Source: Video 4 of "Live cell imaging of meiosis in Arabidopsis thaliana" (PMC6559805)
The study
The authors set up live confocal imaging of male meiocytes inside intact anthers of isolated Arabidopsis flower buds. They score cell shape, microtubule array, nucleus position, nucleolus position and chromatin, and use combinations of these to define stages called landmarks.

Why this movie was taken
It is part of a test case on tam, a mutant in the meiotic A-type cyclin TARDY ASYNCHRONOUS MEIOSIS; a wild-type movie serves as comparison. Single panel, an anther of a tam plant carrying the KINGBIRD reporter. Magenta: tubulin (TagRFP), marking microtubules; nuclei appear as areas without microtubules. Green: REC8-GFP, a meiotic cohesin subunit marking meiotic chromosomes. Blue: chloroplast autofluorescence. The meiocytes lie in the centre of the pollen sacs, surrounded by tapetum cells. One focal plane was selected per time point and drift was corrected. Frames are 10 min apart, except one 80 min gap (880 to 960 min). The printed clock runs from 0 to 2050 min from the start of imaging, not of meiosis; the label below it is the authors' landmark. Scale bar length is not stated.

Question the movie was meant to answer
How do microtubules, nuclei, chromosomes and cell shape change over time in tam meiocytes, and does their course differ from wild type?

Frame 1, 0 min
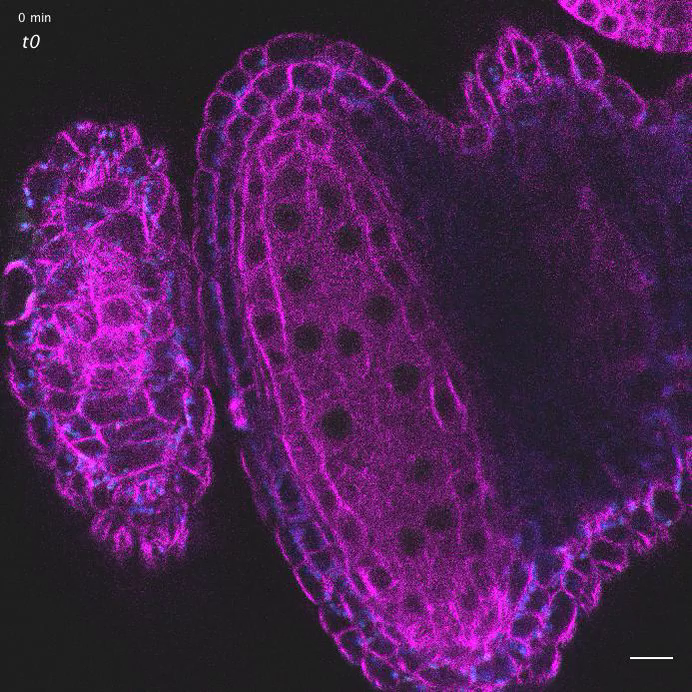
The large anther holds a pollen sac full of male meiocytes, the cells that normally halve their chromosome number by replicating DNA once and then dividing twice, giving a tetrad of haploid cells. A tapetum, which nourishes the meiocytes, lines the sac, and chloroplast-bearing wall layers enclose it. In wild type, microtubules gather around the nucleus during prophase I, then build a spindle for each division. REC8 cohesin holds sister chromatids together and is removed stepwise, from the arms at anaphase I and from the centromeres at anaphase II. TAM, an A-type cyclin, helps CDK activity drive these transitions. Other work shows that tam mutants can be slow or asynchronous, and strong alleles exit after meiosis I as dyads, so timing and the number of divisions are what to follow.

The meiocytes now look early, before any spindle has formed. Tubulin fills their cytoplasm almost evenly, leaving round, dark nuclei, while the tapetum cells show sharp microtubule-rich edges. The meiocytes still form a close-packed column with boundaries hard to trace. REC8-GFP is not distinguishable in their nuclei, so chromosome state cannot be read; cohesin may not yet be abundant, or the signal may simply be too weak. The smaller neighbouring organ, probably another anther, cannot be staged from this section.

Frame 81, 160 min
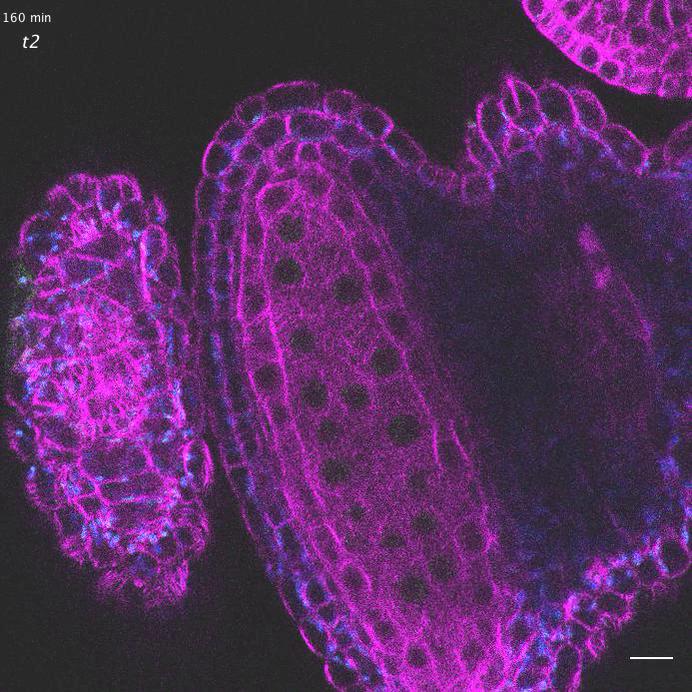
The meiocytes stay in an early meiotic state, with no spindle and no division in 160 min. Their microtubules still fill the cytoplasm almost evenly around round nuclei. A few nuclei at the end may have a slightly stronger tubulin rim, but no clear one-sided or complete perinuclear array has formed. Early prophase I is a long phase, when chromosomes pair and recombine, so a quiet interval is expected and does not by itself show that loss of TAM is slowing the cells.

The authors' label moves from t0 to t1 within 20 min and to t2 by 160 min, so they scored changes too subtle to see securely here. Meiocyte nuclei now contain faint granular signal, possibly REC8-GFP on chromosomes, but the whole image is also brighter, so cohesin loading cannot be claimed. The meiocytes remain packed together within an intact tapetum, with no sign of separating or rounding up.

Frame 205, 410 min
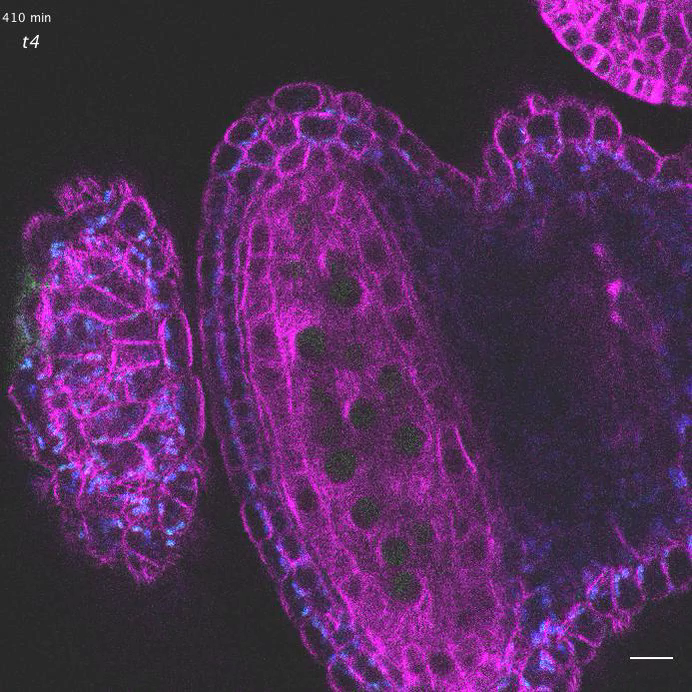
The meiocytes are starting to polarise their microtubules, a step of prophase I. Tubulin, evenly spread through most of this interval, is patchier by 410 min, with brighter arcs pressed against one side of several nuclei and dimmer cytoplasm elsewhere. The cells are probably moving microtubules toward the nuclear envelope; in wild type, such a one-sided array precedes one that encircles the nucleus. The authors' label runs through t3 to t4, which fits. Nuclei remain round, with no spindle, and the meiocytes remain packed together.

REC8-GFP is now more convincing: granular signal fills meiocyte nuclei while tapetum nuclei stay dark, as expected for cohesin on meiotic chromosomes, though individual threads are unresolved. Not every nucleus has an arc, but one optical section can miss it, so this is not yet evidence of tam asynchrony. The neighbouring organ's shifting microtubule pattern mostly reflects changes in focal depth, not remodelling.

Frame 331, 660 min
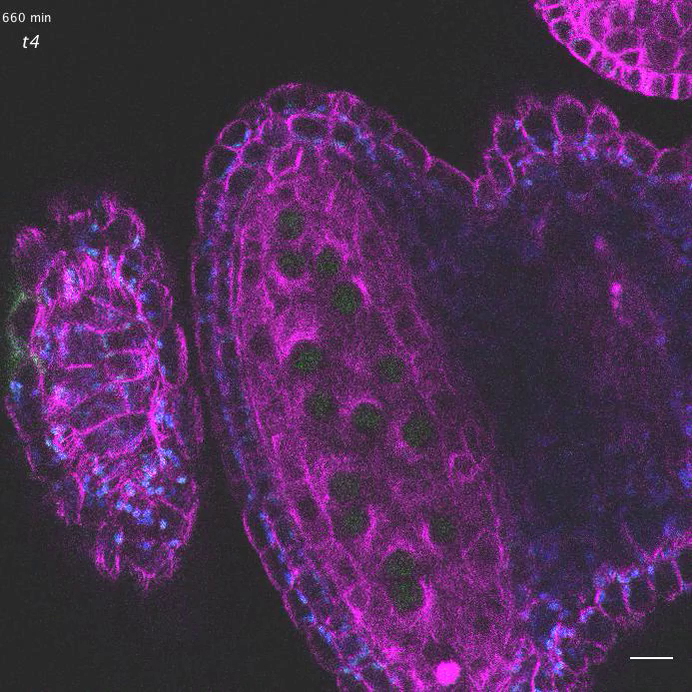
The meiocytes hold their polarised prophase I state while the tapetum around them goes through a burst of apparent mitosis. Tubulin crescents now cap one side of most meiocyte nuclei and stand out more sharply against the cytoplasm, so the one-sided array has strengthened, but it does not yet encircle the nucleus. The label stays at t4 for the whole 250 min, consistent with the slow chromosome pairing and synapsis of this phase. REC8-GFP persists as granular nuclear signal, so cohesin remains on chromosomes that are not visibly condensing.

Compact, tubulin-dense bodies appear in the tapetum at 560 min, near the tip and middle of the sac, and more follow there until about 610 min. From about 600 min others appear lower down and at the base, where one is still bright at 660 min. They are probably mitotic spindles, appearing in a rough tip-to-base wave whose two ends overlap. In wild-type anthers, tapetal nuclei divide without cytokinesis around this stage, giving binucleate cells, but paired nuclei are not resolved here. Whether tam alters this timing needs the wild-type comparison.

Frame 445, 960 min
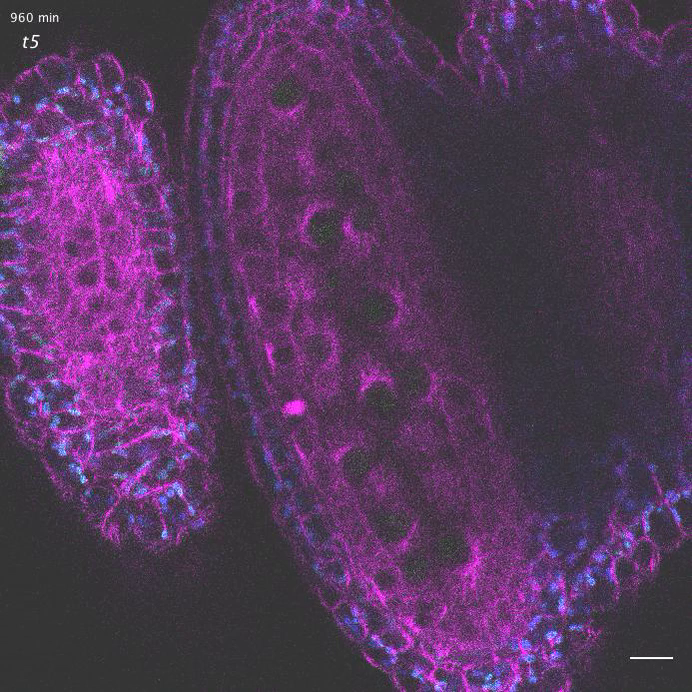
The meiocytes remain in a one-sided prophase I state, still with no spindle or division. Tubulin crescents cap one side of many nuclei at 960 min, and the nucleus with the most extensive arc is still not fully encircled. The authors' label changes to t5 by 690 min and stays there, so the cells probably spend this interval on chromosome pairing and synapsis, which this view cannot resolve. Such persistence alone does not show a tam delay. REC8-GFP remains faintly visible in the nuclei, but the duller image after the 80 min gap rules out judging cohesin loss.

The tapetal burst of apparent mitosis has tapered off: compact tubulin-dense bodies now appear singly at changing places along the sac's edge, the latest at 960 min on its outer flank. Nearby tapetum cells show round nuclei outlined by tubulin, probably in interphase, but whether each cell now holds two nuclei remains unclear. The neighbouring organ's apparent change mostly reflects a deeper optical section.

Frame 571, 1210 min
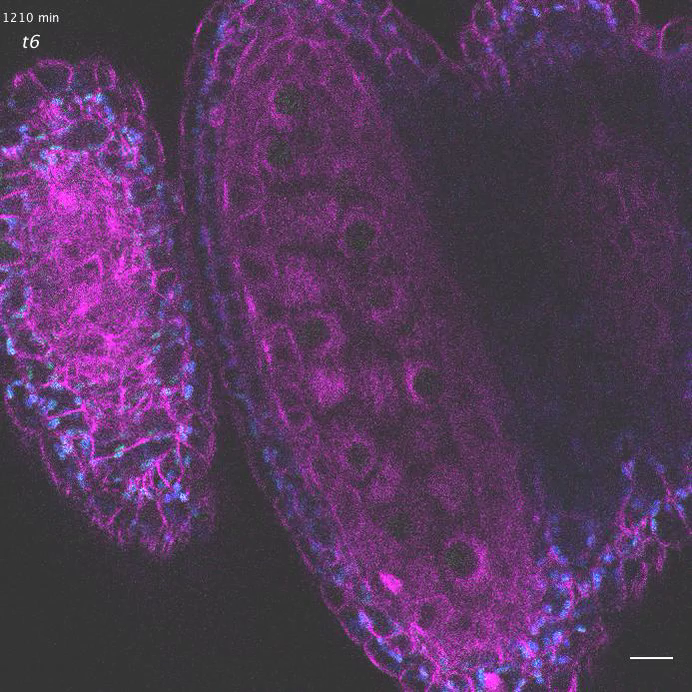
The meiocytes are still in prophase I, now probably extending their microtubules further around the nucleus. The array is mixed: some nuclei keep a one-sided tubulin crescent, while others, notably a large one near the base of the sac, have a broader rim that is still stronger on one side. In wild type, the crescent develops into a ring before the nuclear envelope breaks down. The authors' label moves to t6 by 1080 min, but the differences between nuclei could come from where the section cuts each array, so they do not establish tam asynchrony. No spindle forms, and faint granular REC8-GFP in several nuclei indicates that cohesin remains.

By 1210 min, dark gaps separate some patches of meiocyte cytoplasm. The cells may be starting to part as callose is deposited between them, but this needs confirmation in later frames. Late tapetal mitoses probably continue sporadically: single tubulin-dense bodies lie along the outer flank at 1080 min and near the base at 1210 min.

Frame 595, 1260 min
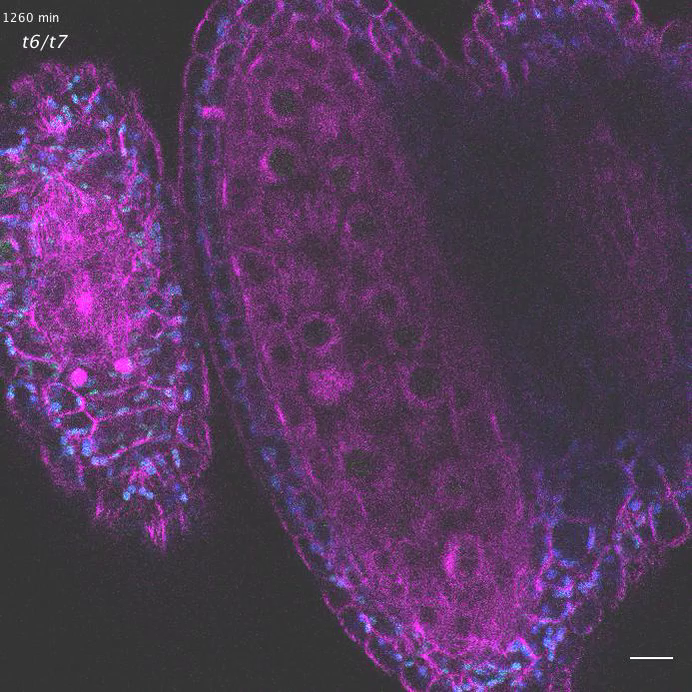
The meiocytes are probably closing their perinuclear microtubule arrays, a late prophase I step before nuclear envelope breakdown. By 1260 min, tubulin forms near-complete rims around several nuclei near the tip, middle and base, although some remain stronger on one side; the large basal nucleus looks fully ringed at 1250 min. The authors' label becomes t6/t7 from 1230 min, probably because meiocytes occupy both states. That could be a normal transition and does not by itself show tam asynchrony. Nuclei stay round, faint granular REC8-GFP persists in some, and no spindle has formed. The dark gaps seen at 1210 min are less distinct, so cell separation remains unconfirmed.

Somatic cells are still dividing. On the outer flank near the tip, a wall-layer cell's compact tubulin body becomes a band across the cell by 1250–1260 min, probably a spindle giving way to a phragmoplast that builds the new wall. The basal tubulin body, probably a tapetal spindle, persists to 1250 min and is gone at 1260, through mitotic exit or a shift in focal depth.

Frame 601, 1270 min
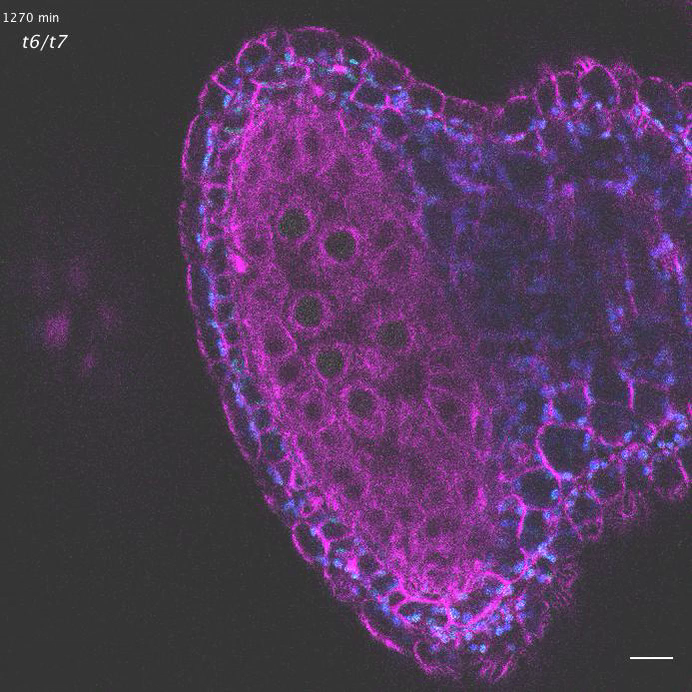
The meiocytes remain in late prophase I, and most of the change over these 10 min comes from a shift in the optical section, which lost the neighbouring organ and cut the anther at a different level. The same nuclei cannot be followed across it. What the new section adds is a clearer sample of the population: about half a dozen mid-sac nuclei are encircled by a thin, fairly even tubulin rim, supporting the earlier reading that perinuclear arrays are closing. Others show weaker or indistinct rims, consistent with the unchanged t6/t7 label, but they may be cut off-centre.

REC8-GFP fills the ringed nuclei as fine granules while nearby tapetum nuclei look dark, so cohesin is still on the chromosomes. The rounded, sharply bounded nuclei and the absence of spindles suggest that nuclear envelopes are intact. A compact tubulin body on the outer flank may be another tapetal spindle, but the dividing wall-layer cell can no longer be traced.

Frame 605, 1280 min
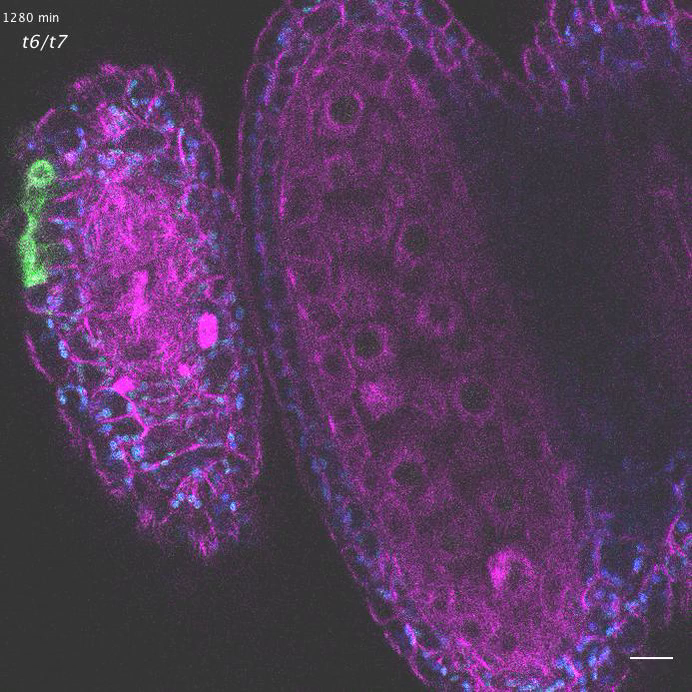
The meiocytes remain in late prophase I with no clear spindle, but some perinuclear arrays are becoming lopsided. The section has returned close to that of 1260 min, only displaced sideways, so individual cells can be recognised again. Most still have near-complete tubulin rims from tip to base. The large basal cell, whose nucleus was fully ringed at 1250 min, now has a dense tubulin cap on one side. It is therefore not simply lagging at the earlier crescent stage: tubulin is piling up beside a ring that had already closed. A mid-sac cell with a bright patch and no clear nucleus had the same patch at 1260 min, so it is probably an array cut above its nucleus rather than a newly formed spindle. The unchanged t6/t7 label fits a mixed population, without establishing tam asynchrony. REC8-GFP is too faint to judge.

In the neighbouring organ, a barrel-shaped tubulin body beside the inner tissue is probably a mitotic spindle; other dense patches are less certain. The intense green-channel signal in its outermost cells fills cytoplasm and outlines a round body, so it is probably autofluorescence from damaged or stressed epidermis, not meiotic cohesin.

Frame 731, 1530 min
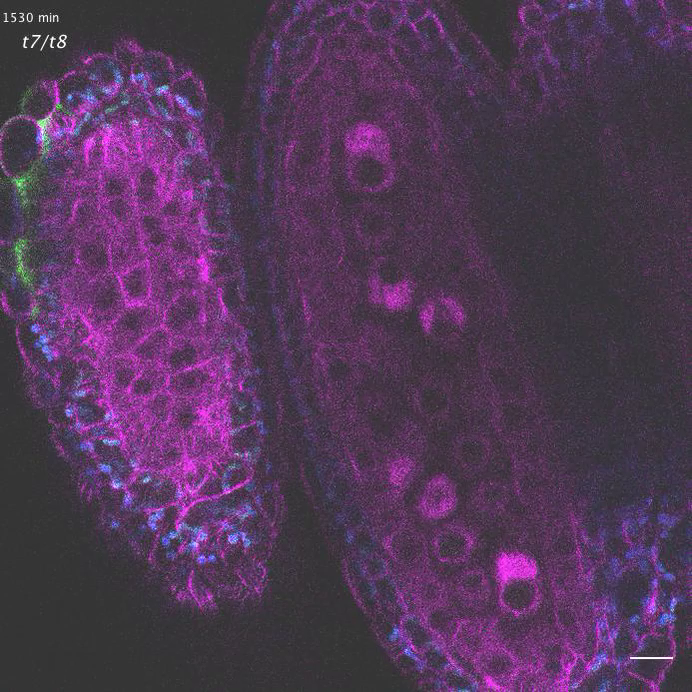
A growing subset of tam meiocytes builds dense tubulin masses beside nuclei that still look intact, without progressing to a clear spindle. The basal cell can be followed from 1280 min: its cap thickens into a block by 1320 min and persists to 1530 min, while a thinner rim surrounds the dark, round nucleus. A cell near the tip gains a similar mass from about 1320 min, and a mid-sac cell, thinly ringed at 1280 min, develops heavy arcs on opposite sides of its nucleus. By 1530 min about six cells in the section carry masses or thickened rims, while neighbours stay thinly ringed.

The population is therefore mixed for hours, fitting the t7/t8 label from 1360 min. In the wild-type movie of this study rings stay thin and even until spindles form, whereas a companion tam movie shows the same ectopic masses, so they are probably a tam defect. Unbalanced cyclin-CDK control, reorganising microtubules before envelope breakdown, could explain them. REC8-GFP remains too faint to judge.

In the neighbouring organ, compact, probably mitotic bodies disappear by 1360 min. Ballooning cells beside its autofluorescent epidermis support local damage.

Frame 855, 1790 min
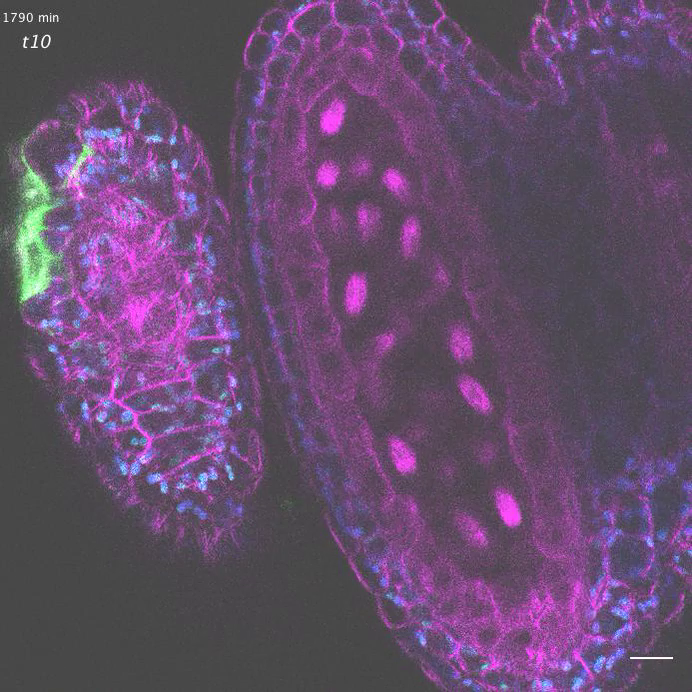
The tam meiocytes enter M phase of meiosis I almost together, after a long wait in late prophase. Through 1740 min, thin perinuclear tubulin rims persist beside cells with dense masses; in one mid-sac cell two arcs condense into bars flanking the nucleus by about 1600 min, still without a spindle. At 1750 min some basal nuclei have thick, angular rims, as expected when envelopes are about to break down. By 1760 min spindles fill the base while nuclei near the tip are still ringed, and from 1770 min compact, often tapered spindles occupy the sac from tip to base. Most cells therefore convert within about 20–30 min, the base slightly before the tip, as tubulin moves from rims and cytoplasm, now dark, into spindles.

The label passes through mixed states, t7/t9/t10 and t9/t10, to t10 at 1770 min, which fits metaphase I, though chromosome alignment and REC8-GFP cannot be read. The switch is about as quick in the wild-type movie, so CDK with other cyclins probably suffices for entry. The basal cell that carried a mass is replaced at 1760 min by one of the largest spindles, so its mass was probably drawn in, as can be followed in a companion tam movie.

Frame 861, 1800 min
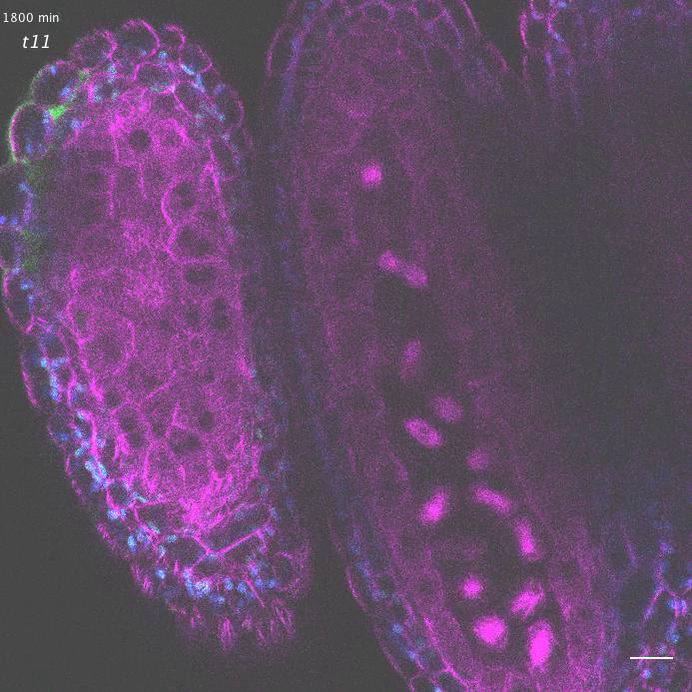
The tam meiocytes are still in M phase of meiosis I, and some may be starting anaphase. The section has returned to the plane of 1760 min, so the same basal cells can be recognised: they still hold compact tubulin bodies in dark cytoplasm, and spindles have now lasted about 40 min there, much as in the wild-type movie. No nucleus is ringed, so no cell has visibly rebuilt an interphase-like array. Several bodies near the base are short and broad, as in metaphase, while those along its inner flank are longer and narrower; one has lengthened by roughly a third since 1760 min, though tilt could contribute. Toward the tip, two tubulin lobes joined by a fainter middle could be the half-spindles of one anaphase cell pulling homologues apart, or simply two neighbouring spindles.

The label's move from t10 to t11 fits progression. REC8-GFP is unreadable, so cohesin loss from the arms cannot be confirmed.

The new section through the neighbouring organ shows inner cells with tubulin-filled cytoplasm, dark round nuclei and no clear spindles, so the M-phase burst is not visibly shared there.

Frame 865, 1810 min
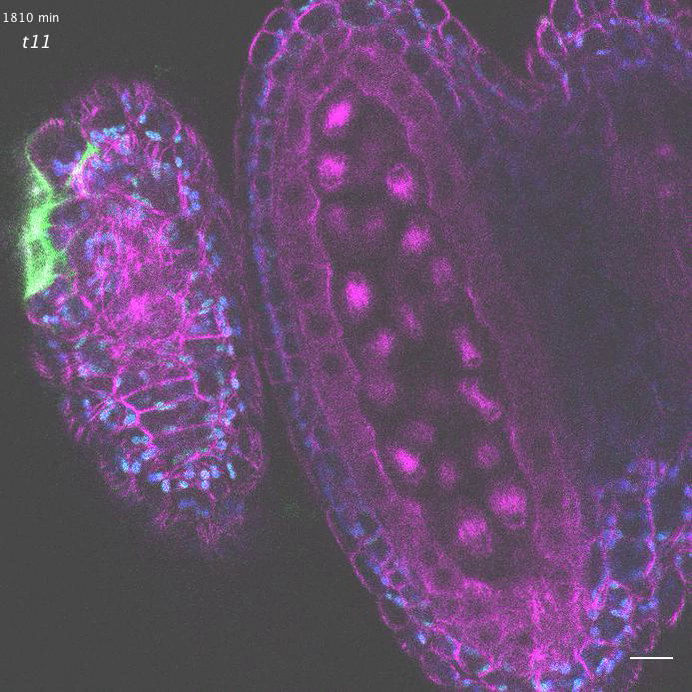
The tam meiocytes are passing from metaphase into anaphase I, and a few may already be starting to rebuild nuclei. This section repeats that of 1790 min and cuts many cells from tip to base, all in cytoplasm otherwise depleted of tubulin, so the few bodies near the tip at 1800 min reflected the plane, not lagging cells. In several cells the tapered spindle seen at 1790 min has become shorter and broader, while two along one flank have become elongated and narrow, one with a brighter patch at each end, as expected if anaphase is separating homologues.

In a cell near the base and another near the tip, a small dark area edged by a thin tubulin line now sits at one end of the body. Each lies where the same section showed a whole spindle at 1790 min, so it is probably a chromosome set or nucleus forming at a spindle pole. The label stays at t11, and REC8-GFP is unreadable.

The tapetum has diffuse tubulin around dark, round nuclei and no evident spindles, so its mitoses appear to be over in this section. The neighbouring organ's change is a more superficial cut.

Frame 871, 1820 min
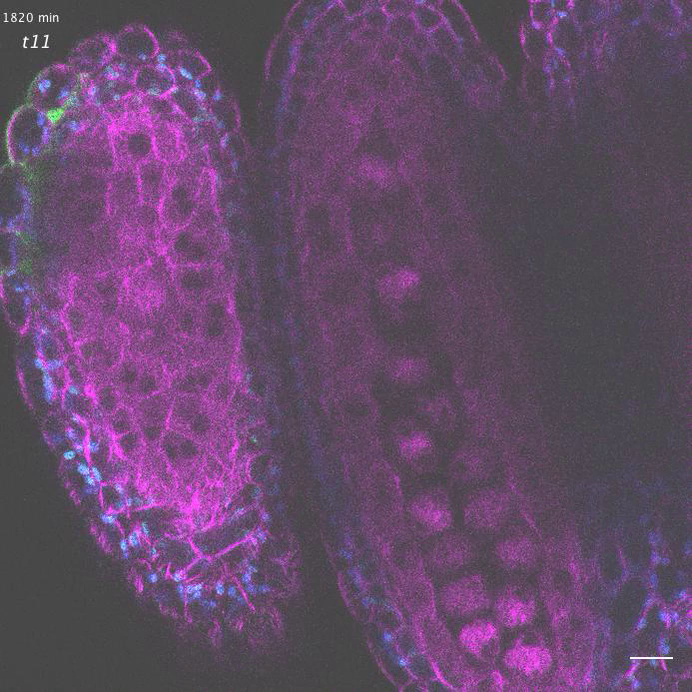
The tam meiocytes are moving from anaphase toward telophase I. The section repeats that of 1800 min, and the same basal cells that held compact, bright spindles then now contain broader, fainter, rounder tubulin bodies that fill much of each cell, separated by narrow dark gaps; nearer the middle a few compact bodies remain. The change therefore took no more than 20 min. As homologues separate, spindle microtubules normally spread into a wide array between the two chromosome sets, which would produce this broadening. The base may be slightly ahead of the middle, but spindles seen end-on or off-centre could look similar, so the difference is not evidence of tam asynchrony.

No paired daughter nuclei or clear phragmoplasts are visible in this plane, and the label stays at t11, so exit from meiosis I is not established. REC8-GFP remains unreadable.

The neighbouring organ is again cut deeply, showing inner cells with tubulin-filled cytoplasm, dark interphase-like nuclei and no clear spindles, which supports the M-phase burst being confined to the large anther's meiocytes.

